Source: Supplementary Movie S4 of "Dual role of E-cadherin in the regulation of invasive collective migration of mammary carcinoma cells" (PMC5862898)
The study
The authors film 4T1 cells, a metastatic mouse mammary carcinoma line, in culture and in mice, and test how contacts between cells and the adhesion protein E-cadherin relate to the way the cells migrate and invade.

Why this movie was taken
Most of the culture movies show cells on flat, fibronectin-coated dishes; this one looks at the same cell line inside a three-dimensional matrix. Unmodified, untreated 4T1 cells were mixed into a rat-tail collagen type 1 gel and filmed after 16 h in culture, at a level 200 µm above the bottom surface, inside the gel. Single panel, phase contrast, 20x/0.5NA objective, greyscale, no fluorescent marker. Cells above or below the focal plane look blurred or ringed. One frame every 5 min for 5 h; the printed clock runs from 0 to 300 min. Scale bar 50 µm.

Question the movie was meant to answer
How do 4T1 cells embedded in a collagen gel move, and what happens to the contacts between neighbouring cells over time?

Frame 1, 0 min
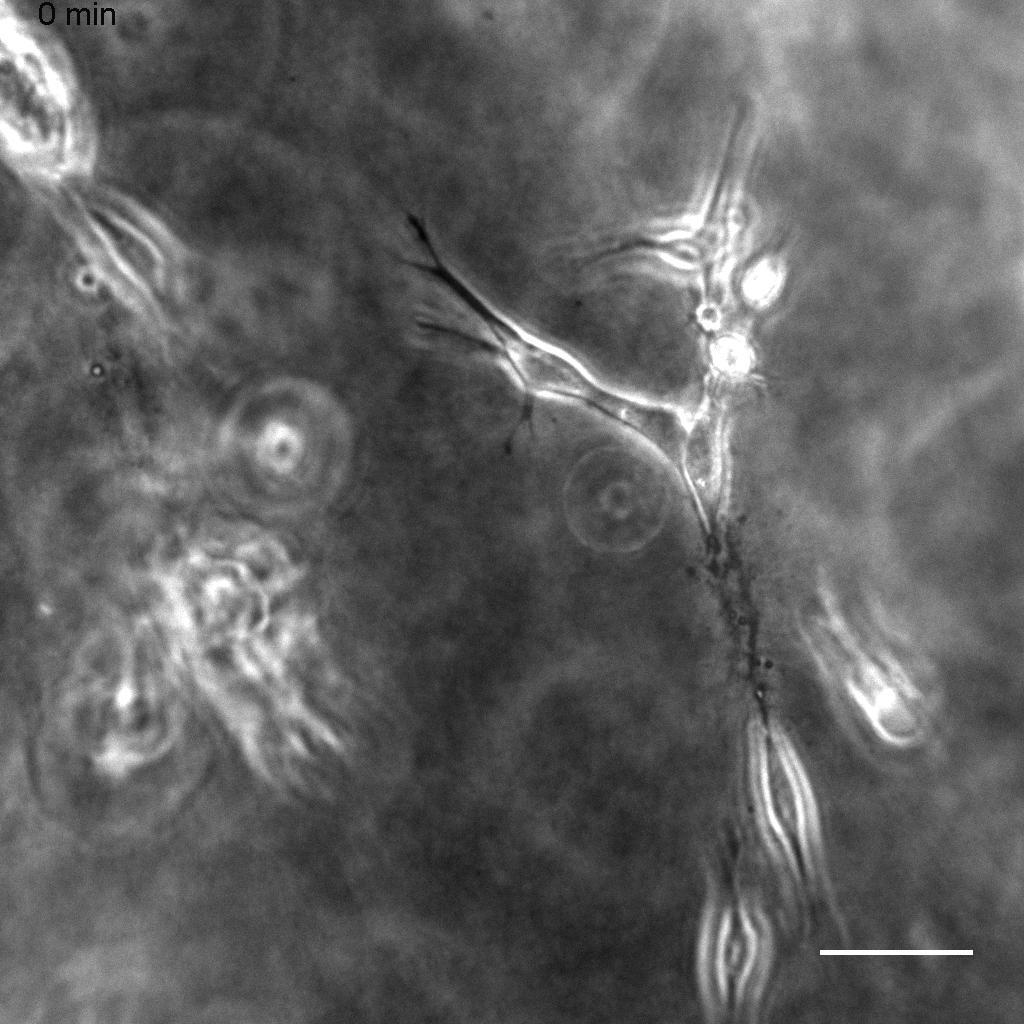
4T1 carcinoma cells in this gel are held in a mesh of collagen I fibres, which serves as both foothold and obstacle. In other work, carcinoma cells in collagen extend actin-rich protrusions, grip fibres through integrins, pull with actomyosin, and squeeze through pores or widen them with proteases. 4T1 cells also express E-cadherin, which can couple neighbours through their cortical actin. The movie asks whether embedded cells travel as attached groups or singly, and whether their contacts last, break or re-form.

After 16 h the cells are already polarised and invasive in shape. The group in focus stretches roughly 140 µm, and its leading cell sends branched, fine-tipped protrusions into the matrix away from its neighbours, probably probing and gripping fibres. At its rear, this cell appears to meet a second, narrow cell at a bright junction, though phase contrast alone cannot show whether E-cadherin is there. Compact, bright bodies beside them may be rounded live cells or dying ones. A granular strand runs from this group toward spindle-shaped cells in line with it, possibly a path cleared by earlier migration and littered with cell remnants, or else thin, out-of-focus processes. One frame cannot show direction, speed or contact stability.

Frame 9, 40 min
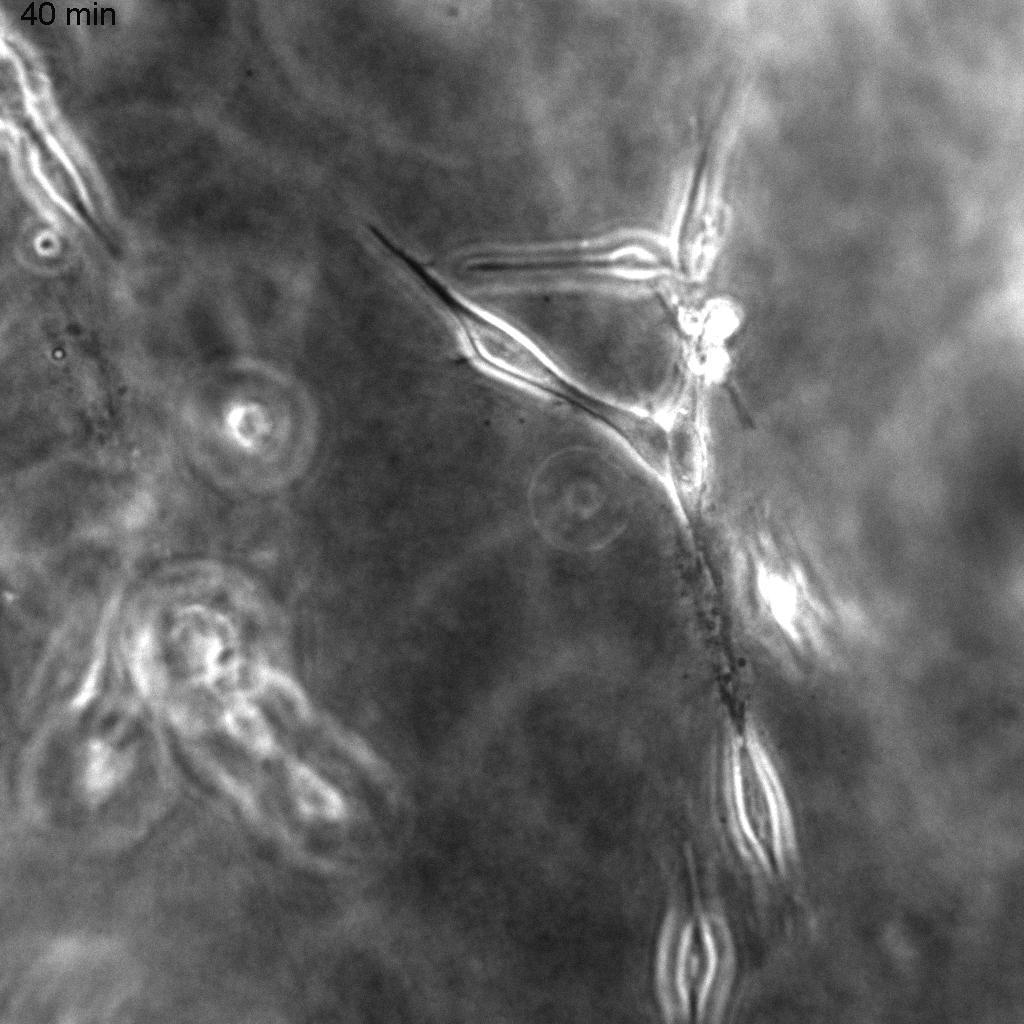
The attached group is reshaping while its contacts hold. After allowing for a shared drift of the field, the leading cell's tip has barely advanced. Its side branches have withdrawn, leaving one spike, and the wide part of its body has slid toward that tip, as if the losing branches were retracted and actomyosin pulled the cell along the surviving grip. Its rear still meets the narrow cell, so this junction has lasted 40 min under probable tension. Next to it, another cell steadily extends a slender process by roughly 25 µm, mostly in the first 30 min, roughly parallel to the collagen plane in focus.

The fastest mover is a rounded cell beside the granular strand, which travels roughly 40 µm toward the group. At 15 min it forms two joined lobes; the rear lobe then shrinks as the front one brightens. That fits a cell squeezing through a tight pore better than division, though focus leaves this unsettled. It has no visible neighbour contact, so attached and single-cell behaviours coexist here.

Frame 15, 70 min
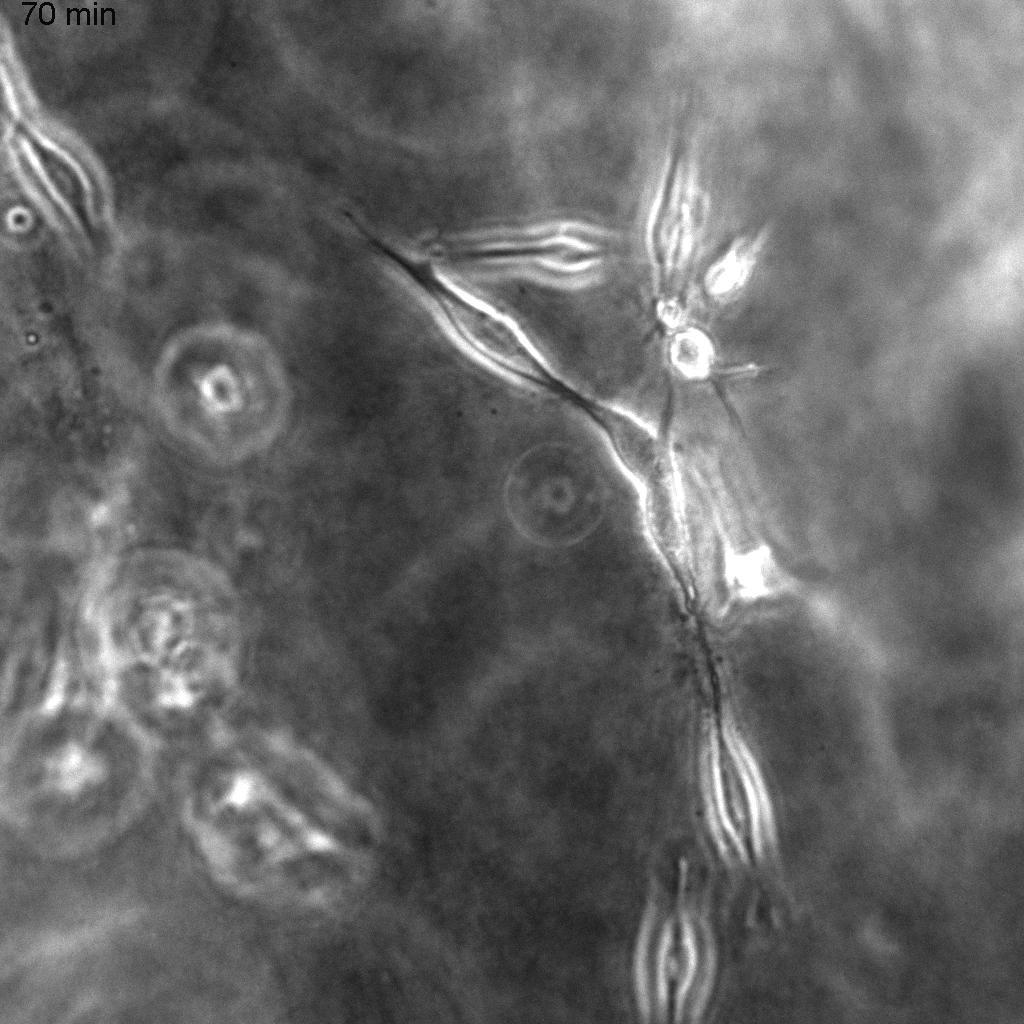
The 4T1 cells are now exchanging partners: some contacts let go while the key junction stretches but holds. The narrow cell moves roughly 30 µm along the granular strand, away from the bright bodies, leaving a thin tail toward them. It stays joined to the triangular body behind the leading cell's darkening waist, which could be the leading cell's rear or a separate cell. That body hardly moves, so this contact is probably remodelled under load. The narrow cell's route supports the strand being a low-resistance track.

The slender cell pulls its rear away from its upright neighbour after about 55 min and slides toward its own tip, which now lies beside the leading cell's front. Rear release is visible; a new contact there is uncertain because the two cells may lie at different depths.

The bright bodies are at least partly live cells. One elongates and departs, while a rounded one carries fine processes; separating daughters are possible. The former fastest mover has slowed, with thin processes now seen toward the narrow cell.

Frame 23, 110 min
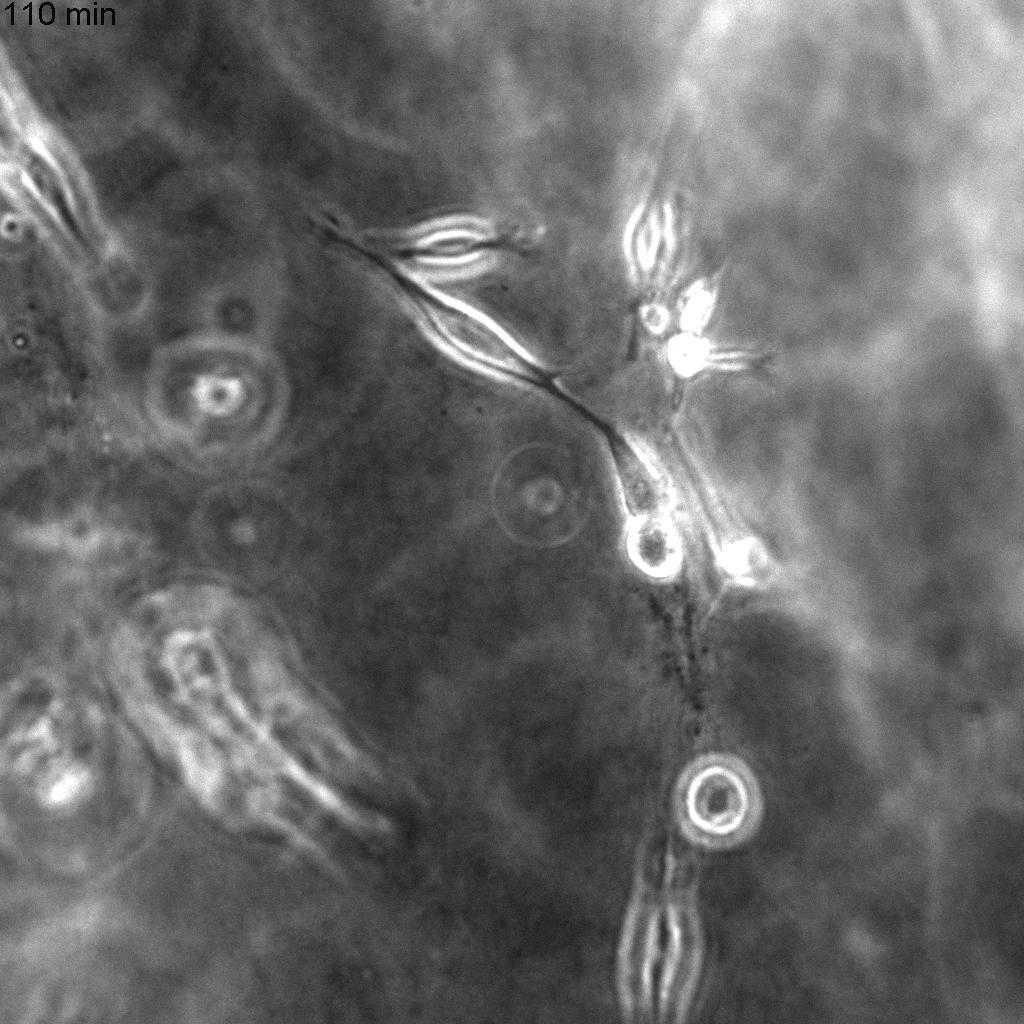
Two 4T1 cells now give up their elongated shape and round up, probably to divide, while neighbouring contacts persist. After 75 min the narrow cell lets go of its tail toward the bright bodies, gathers at the mouth of the granular strand and is spherical by 95 min, with a dense centre. The spindle cell farther down the strand rounds abruptly between 95 and 105 min. In collagen, other carcinoma cells divide either fully rounded or still elongated [PMC4872764]. Loss of grip or a switch to amoeboid shape could look similar; no division is visible yet. The dark granules remain after both cells shrink back, favouring deposited remnants or a track over live processes.

The leading cell stays nearly in place. Behind its thinning neck, the triangular body has a nucleus-like centre and a distinct edge against the rounded cell, so it is probably a separate middle cell. The neck would then be a tether between the leading and middle cells, and the middle cell's contact with the narrow cell survives rounding.

The slender cell snaps its rear forward roughly 25–30 µm, mostly by 85 min, as stored tension would allow, then regrows a short rear process. The bright cell that departed returns against its rounded partner, suggesting contacts can re-form.

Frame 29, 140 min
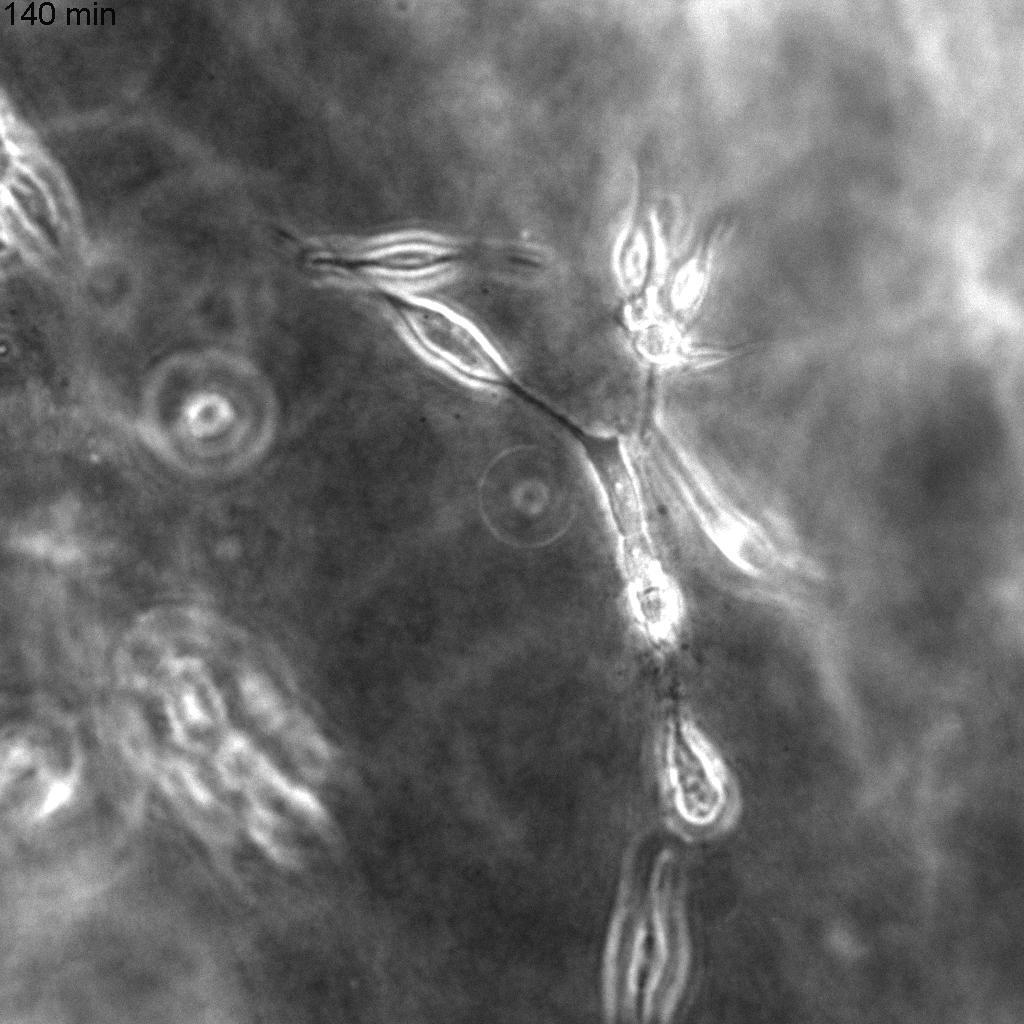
The narrow cell probably divides, and both rounded 4T1 cells regain their polarity and head toward each other along the granular strand. At 115 min, about 20 min after rounding, a deep crease cuts the narrow cell into two overlapping bodies. That fits cytokinesis better than a bleb, though I cannot follow two nuclei. By 125 min it elongates, and its front advances roughly 20 µm down the strand by 140 min. The middle cell is stretched behind it: the edge between them shifts about 12 µm down the strand without opening, while the leading cell's tether stays put. That contact thus survives both rounding and renewed pulling.

The farther cell stays round until about 130 min, then sends a process up the strand as a single teardrop. No cleft is visible, so mitosis remains likely but unproven here. Both cells re-entering the strand supports a reusable, low-resistance track; they have not clearly met.

The former fast mover stretches into a spindle, while the bright rounded cell flattens among its neighbours and stays in contact with them. From it, a process thickens toward the spindle's tail and the middle cell's upper end, perhaps forming a new contact. The slender cell now overlaps the leading cell's front.

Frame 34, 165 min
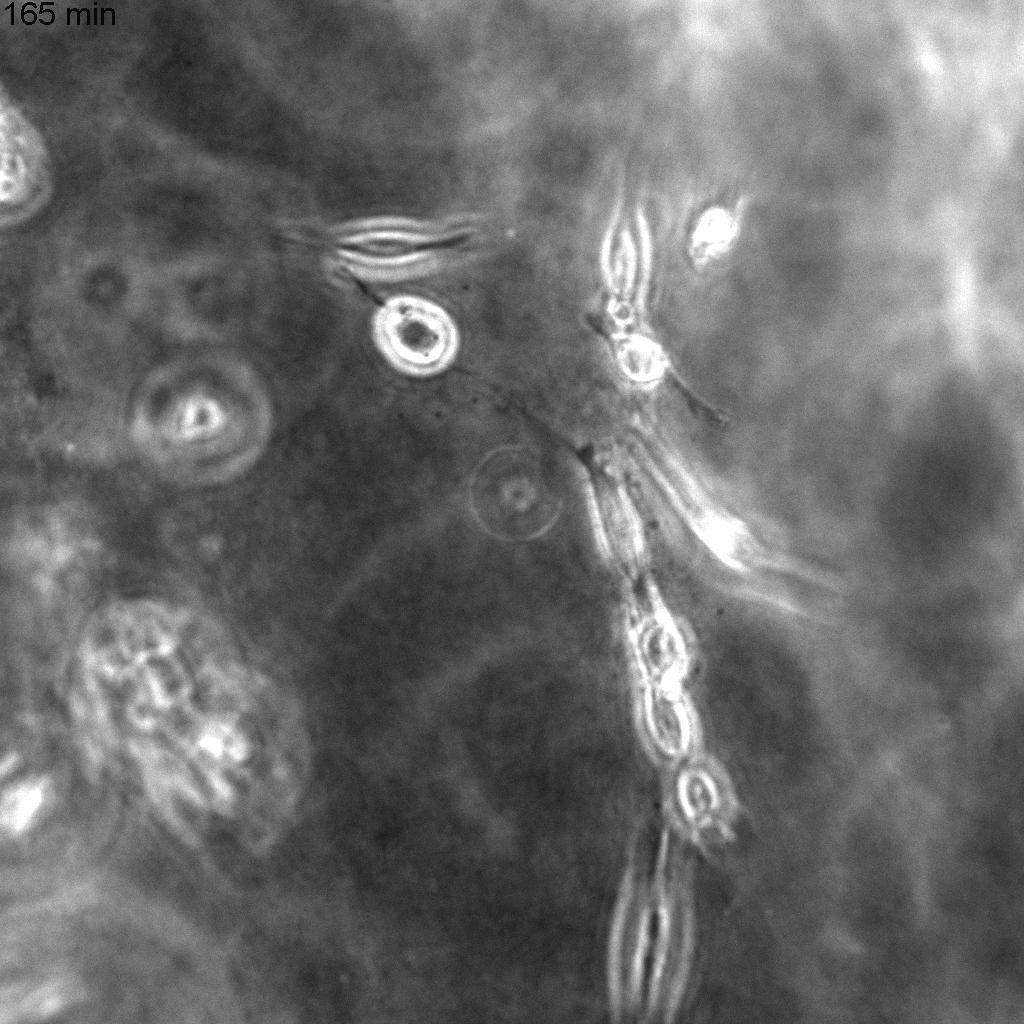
The tether between the leading and middle cells fails as the leading cell rounds, while the farther cell divides and joins the file. The leading cell turns from a spindle into a sphere by about 150 min. Its tether thins first at the leading cell's end, beads, and by 165 min can no longer be followed across the gap. The stub draws back to a dark knob on the middle cell, so the link probably failed toward the leading cell. The middle cell keeps a body roughly 35 µm long throughout, which supports its being a separate cell. A thin retraction-fibre-like thread still runs from the leading cell's front toward the slender cell. Mitotic rounding is likely, though no cleft is seen yet.

The farther cell cleaves at 145 min into two bodies that stay distinct, about 40 min after rounding, so division is the best reading although chromosomes are not visible. By 155 min its upper daughter touches the narrow cell's lower end. The contact between the narrow and middle cells narrows to a waist but holds, leaving a chain along the strand.

Meanwhile the bright returned cell leaves its rounded partner again, so that contact was transient. The partner loses its process toward the middle cell but extends another into the matrix.

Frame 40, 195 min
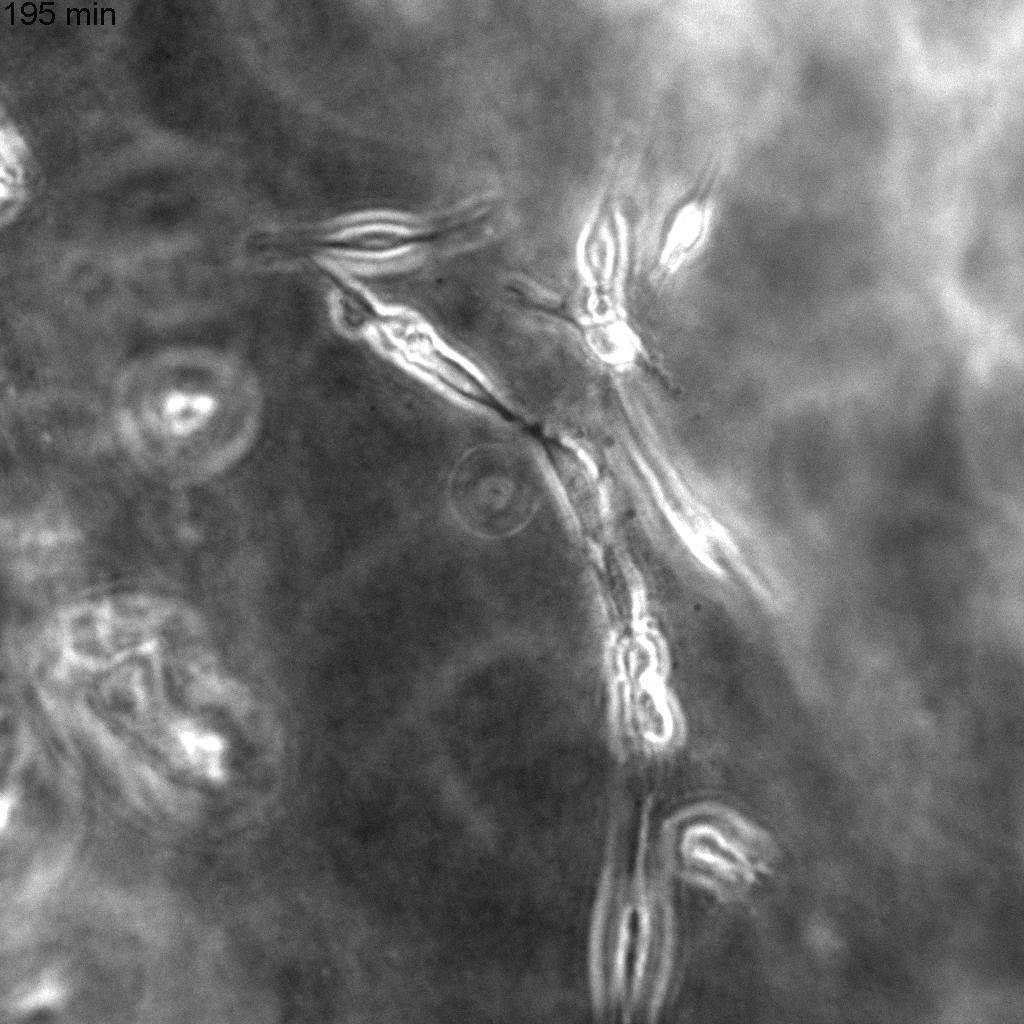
The leading cell divides and the broken link re-forms. It leaves its spherical state by 170 min, and from 175 to 185 min a bright cleft separates two rounded bodies inside it, lying along its former axis; this fits cytokinesis after about 25 min as a sphere. From 175 min a thin process also runs back along the old tether's line to the middle cell's upper end. The rear part then stretches into a tapered body whose tip abuts the middle cell by 195 min. In cells on flat surfaces, daughters respread along retraction fibres into their mother's footprint [PMC7614879]. Regrowth along a surviving thread or matrix track would fit here; whether E-cadherin seals the junction is not visible.

As the daughters spread, the cleft blurs, and from 190 min a small lobe appears at the front beside the slender cell, probably the front daughter's new leading edge.

At the far end of the chain, the lower daughter of the farther cell fans out a ruffled front and pulls off the strand from about 185 min, while its sister stays packed against the narrow cell's lower body.

The rounded partner extends a new process toward the leading cell's side as its opposite one shortens and beads, probably exchanging grips.

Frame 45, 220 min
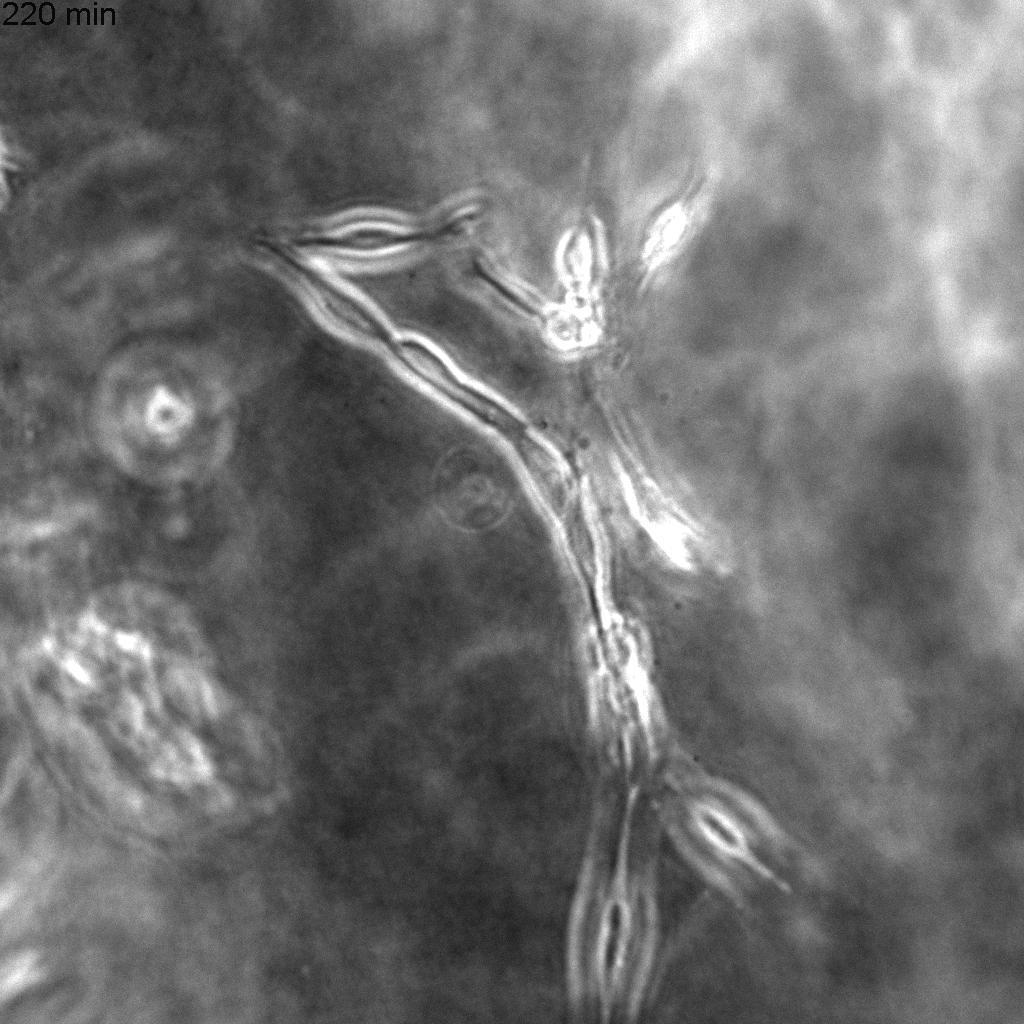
The daughters of the leading 4T1 cell now spread as two cells in line. The cleft between them sharpens again at 205–210 min, at the place where it first appeared. The front lobe merges with the front daughter's body, and by 210 min each daughter is a smooth spindle. The front daughter respreads along the line of the old thread until its tip meets the slender cell's tip, so retained fibres or the matrix track probably guided it; different depths could still mimic contact.

The rear daughter not only meets the middle cell but extends along it. By 220 min its tip overlaps the middle cell's upper body, leaving a nearly continuous chain, so division has added cells without breaking the file.

The lower daughter that left the strand becomes a spindle by 210 min, its front spike pointing outward and its rear reaching back to the chain's base. Its separation may therefore have been brief.

The rounded partner strengthens its process toward the slender cell while the opposite one nearly disappears, supporting grip exchange; a gap remains.

